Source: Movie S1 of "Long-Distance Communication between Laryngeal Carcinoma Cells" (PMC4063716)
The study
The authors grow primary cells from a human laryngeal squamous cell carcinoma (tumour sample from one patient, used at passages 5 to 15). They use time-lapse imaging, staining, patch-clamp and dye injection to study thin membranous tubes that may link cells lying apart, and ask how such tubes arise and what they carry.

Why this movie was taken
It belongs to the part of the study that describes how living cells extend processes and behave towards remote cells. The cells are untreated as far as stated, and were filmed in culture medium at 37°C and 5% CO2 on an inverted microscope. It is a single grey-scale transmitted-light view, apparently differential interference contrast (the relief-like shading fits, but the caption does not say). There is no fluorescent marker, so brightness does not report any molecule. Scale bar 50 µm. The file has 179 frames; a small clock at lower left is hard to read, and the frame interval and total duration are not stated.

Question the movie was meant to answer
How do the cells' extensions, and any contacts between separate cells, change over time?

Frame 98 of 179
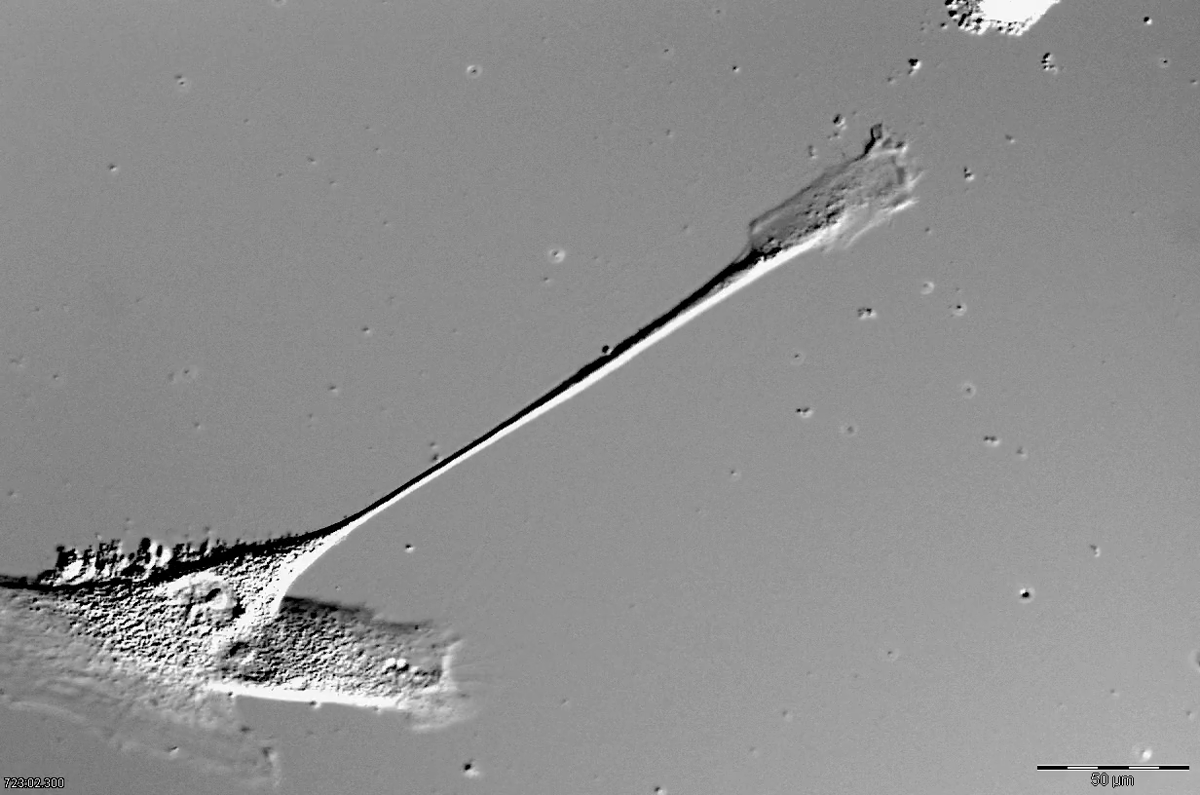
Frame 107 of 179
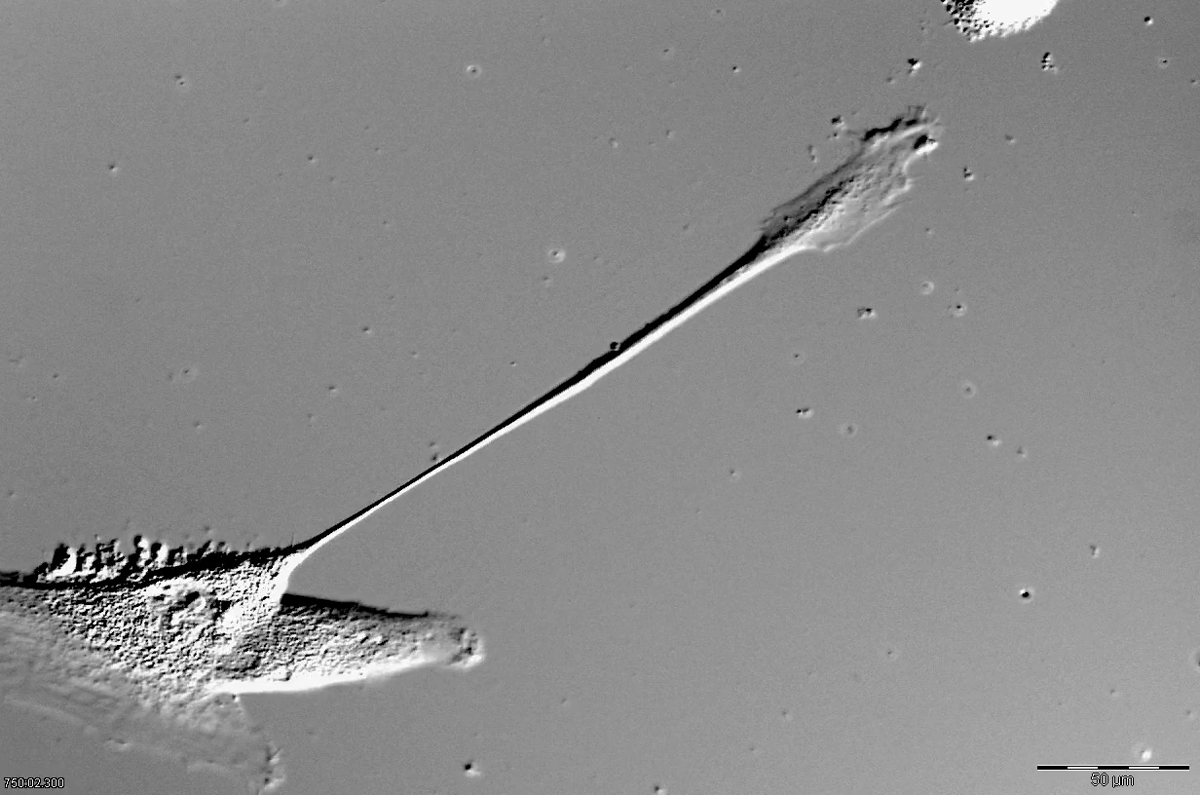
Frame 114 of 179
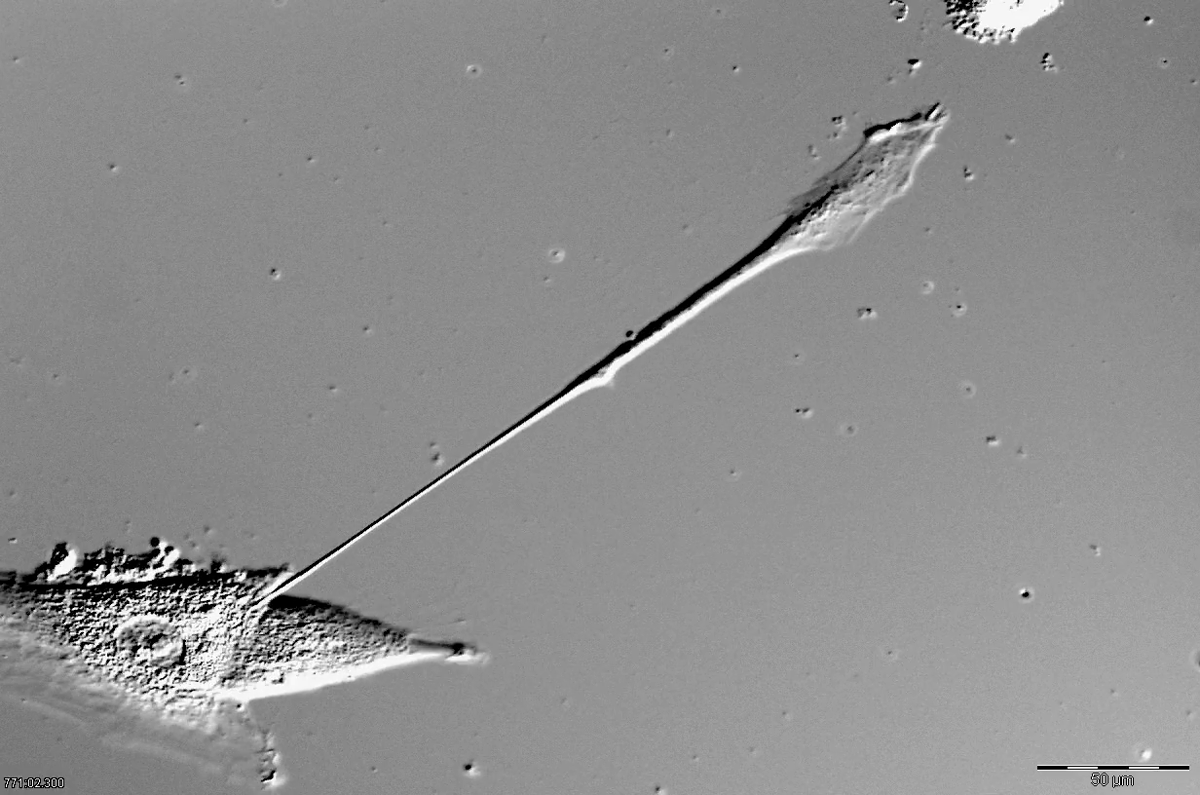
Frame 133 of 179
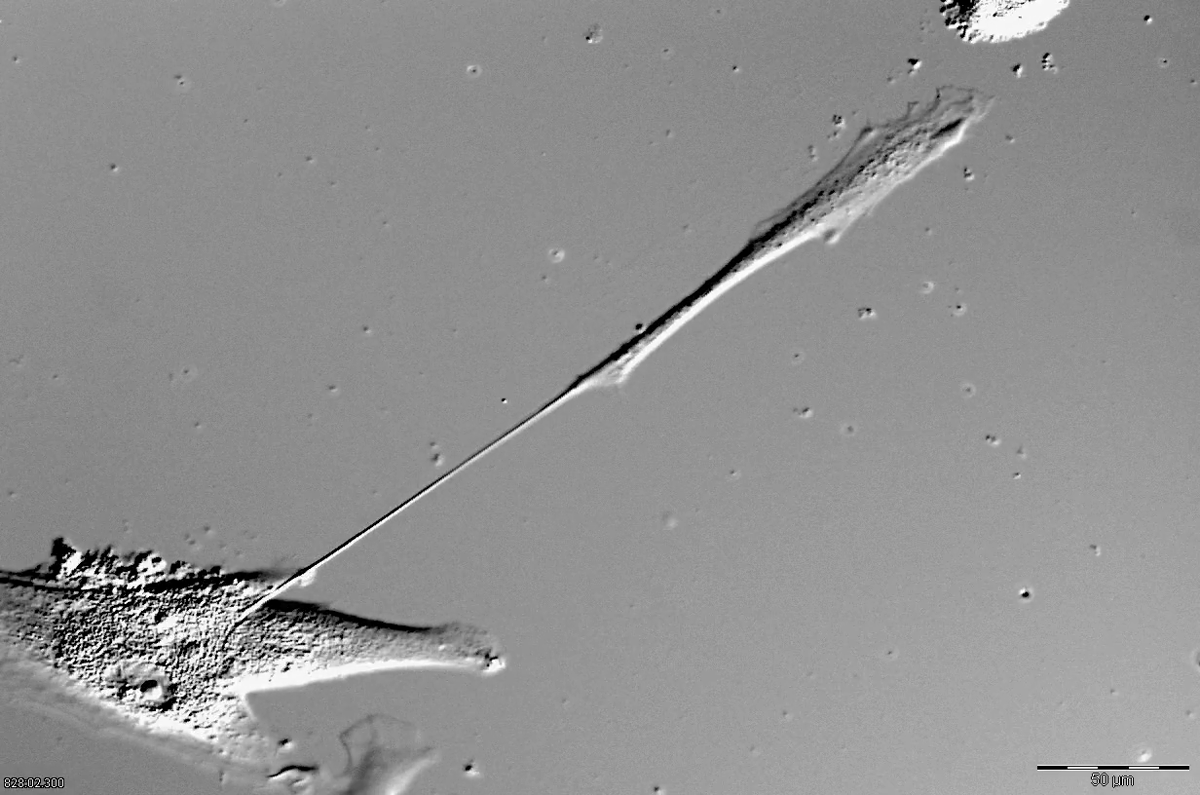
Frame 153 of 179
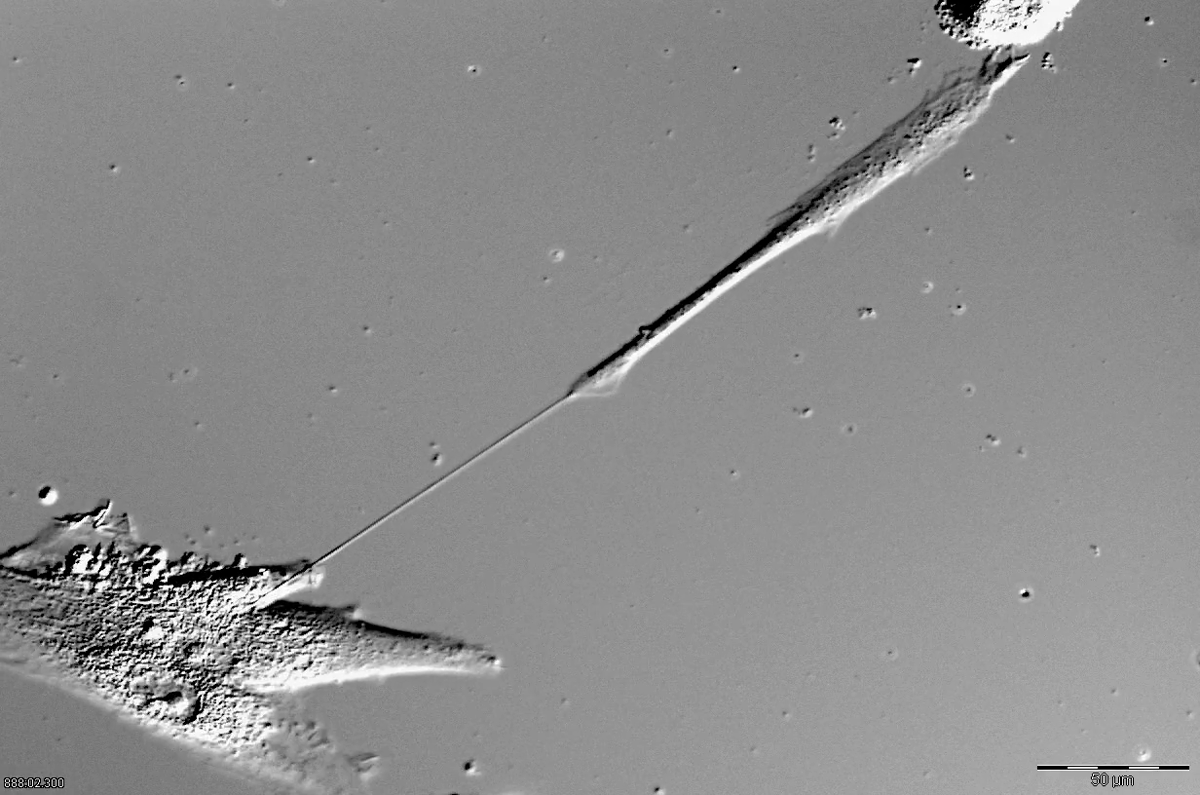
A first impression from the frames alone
A cytoplasmic segment without a visible nucleus behaves like a separate motile unit on a leash. Seen: the proximal arm thins to a straight tether roughly 100 µm long while thick granular cytoplasm stays distally. That segment keeps ruffling, advances, makes contact, separates and then contracts, while the main body shows no matching movement. Established: cell fragments without nuclei can remain motile for a time. Inference: the tether may restrict exchange enough for the segment to act nearly autonomously, a possible route to cytoplast formation by a carcinoma cell. No nucleus is visible there, but absence is not proven without a stain.

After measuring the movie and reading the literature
Far end of a cell arm contracts locally
In one filmed cancer cell, a long arm thins to a fine thread near the cell body, and its thick far end, with no visible nucleus, touches another cell and then shrinks back towards its own rear rather than being pulled in by the body.

What is missing comes first: no tracer, cut or DNA stain was applied to this arm, so exchange across its thread and independence from the body are untested. Everything below rests on one arm, one contact and one retraction.

A laryngeal carcinoma cell sends a long arm towards a remote cell. The burnt-in clock gives 3 minutes per frame up to frame 156, then restarts after a stage move with a gap of unknown length. Registered across that splice, the arm is continuous.

By about frame 120 the half of the arm nearest the body has drained to a straight thread about 1 µm across, close to the optical limit, while the distal half keeps its bulk. At frames 112-116 a small foot-like node forms where thick segment meets thread. The front goes on advancing, about 30 µm in 105 minutes (frames 98-133), near the 19.4 µm/h the authors give for whole cells. It meets the remote cell around frames 143-156. After the remote cell's lamella overlaps it at frames 162-164, the front falls back 32 µm in 42 minutes, while the node's edge stays within 2 µm. The segment thus shortened towards its own rear and was not reeled in by the body.

Two corrections. 'Separates' is incomplete: several fine fibres still join the two. 'No matching movement' is not proven: the body ruffles, and a patch tracker gave body and node a shared drift of about 3 µm. That tracker failed its debris control, and the drift is a tenth of the retraction and opposite in direction.

No nucleus is visible in the segment. The body shows two nucleus-like discs early and again at frame 156. One fades at frames 103-112, but nothing of nuclear size moved along the arm. This remains an inference.

That the thread makes the segment nearly autonomous is not supported. The thread does not break in the film. In other tubes of these cells, siRNA reaches the far end, mitochondria lie inside and dyes pass. A distal process with its own adhesions and actomyosin can contract locally without isolation (established knowledge). Contact or the restart could have triggered the retraction.

The paper reports the reach, contact, retraction and remaining fine tubes, but in the passages read not the draining, node or missing nucleus. Migration without a nucleus is known: dendritic cells fragment into migratory cytoplasts, a worm leader cell fragments, and enucleated amoebae crawl. This is one clear example of local motility in a long process, of modest interest.

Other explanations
1. Tether restricts exchange, making a semi-autonomous cytoplast precursor (the reader's inference). About 8%. For: neck about 1 µm, no visible nucleus, motile for over 2 h after thinning. Against: no detachment; no measure of exchange; S4 shows siRNA signal at the far end of a different thin TT2 within roughly 20-40 min (a faint outline is already there at frame 1), S3 shows mitochondria in a TT2, and the paper's table reports dye permeability for TT2. Those are other tubes, so they do not settle this one.

2. A whole nucleated cell migrating away, or a division bridge (TT1). About 5%. For: spindle shape and own rear. Against: the arm grows from the body from frame 1, no division is filmed, no nucleus is seen in it, and two discs remain in the body.

3. A nucleus moved into the segment at frames 103-112. About 2%. Against: the neck was about 1.2 µm and no bulge travelled.

4. Splice or drift artefact. About 1%. After registration the node is continuous across frames 156/157.

Trigger (a separate question, not part of the shares above): contact with the remote cell, or disturbance when acquisition restarted. Retraction follows overlap with the remote lamella at frames 162-164 and comes about 20 min after the restart. One event cannot separate them.

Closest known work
Nearest: PMC4063716, the source (opened in passages): same event; reports contact and retraction. Left as new: the draining of the proximal arm, the fixed node and the absence of a visible nucleus.

PMC7265309 (opened in passages), the nearest for the autonomy idea: dendritic cells lacking Lfc extend into several channels and fragment into migratory cytoplasts in over 25% of cells; nocodazole-treated cells also fragment. Same: a distal part moves on its own. Differs: perturbed amoeboid cells and complete separation; here nothing separates.

PMC10723291 (opened in passages): with Rac pathway loss the C. elegans distal tip cell breaks into nucleated and enucleate parts, and the enucleate patch can lead a gonad branch. Differs: mutant tissue in vivo.

PMC12341899 (opened in passages): 200 enucleated Amoeba proteus keep migration patterns; it cites a 2018 study of enucleated fibroblasts and endothelial cells migrating on 2D surfaces. Differs: experimental enucleation.

PMC7226329 (not opened, abstract opening only): review of tunneling nanotubes and tumor microtubes in cancer.

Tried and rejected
A kymograph for cargo along the tether showed no clear moving granule; contrast was too poor and no positive control was passed, so this is not evidence of absence. A search for S2's view inside S1 frame 171 scored at most 0.35, against 0.69 for a known-match control, so S2 is not evidently the same tether (an earlier attempt, a check, returned nothing). Patch tracking of node, segment and body failed its debris control and missed the visible retraction; its contrary values are given in the observation. Whole-region activity correlation is weak evidence only. An automatic node threshold in a check locked onto debris at about 201 px; node positions come from a check. Five literature searches on tethered or detached fragments gave no tethered carcinoma segment.

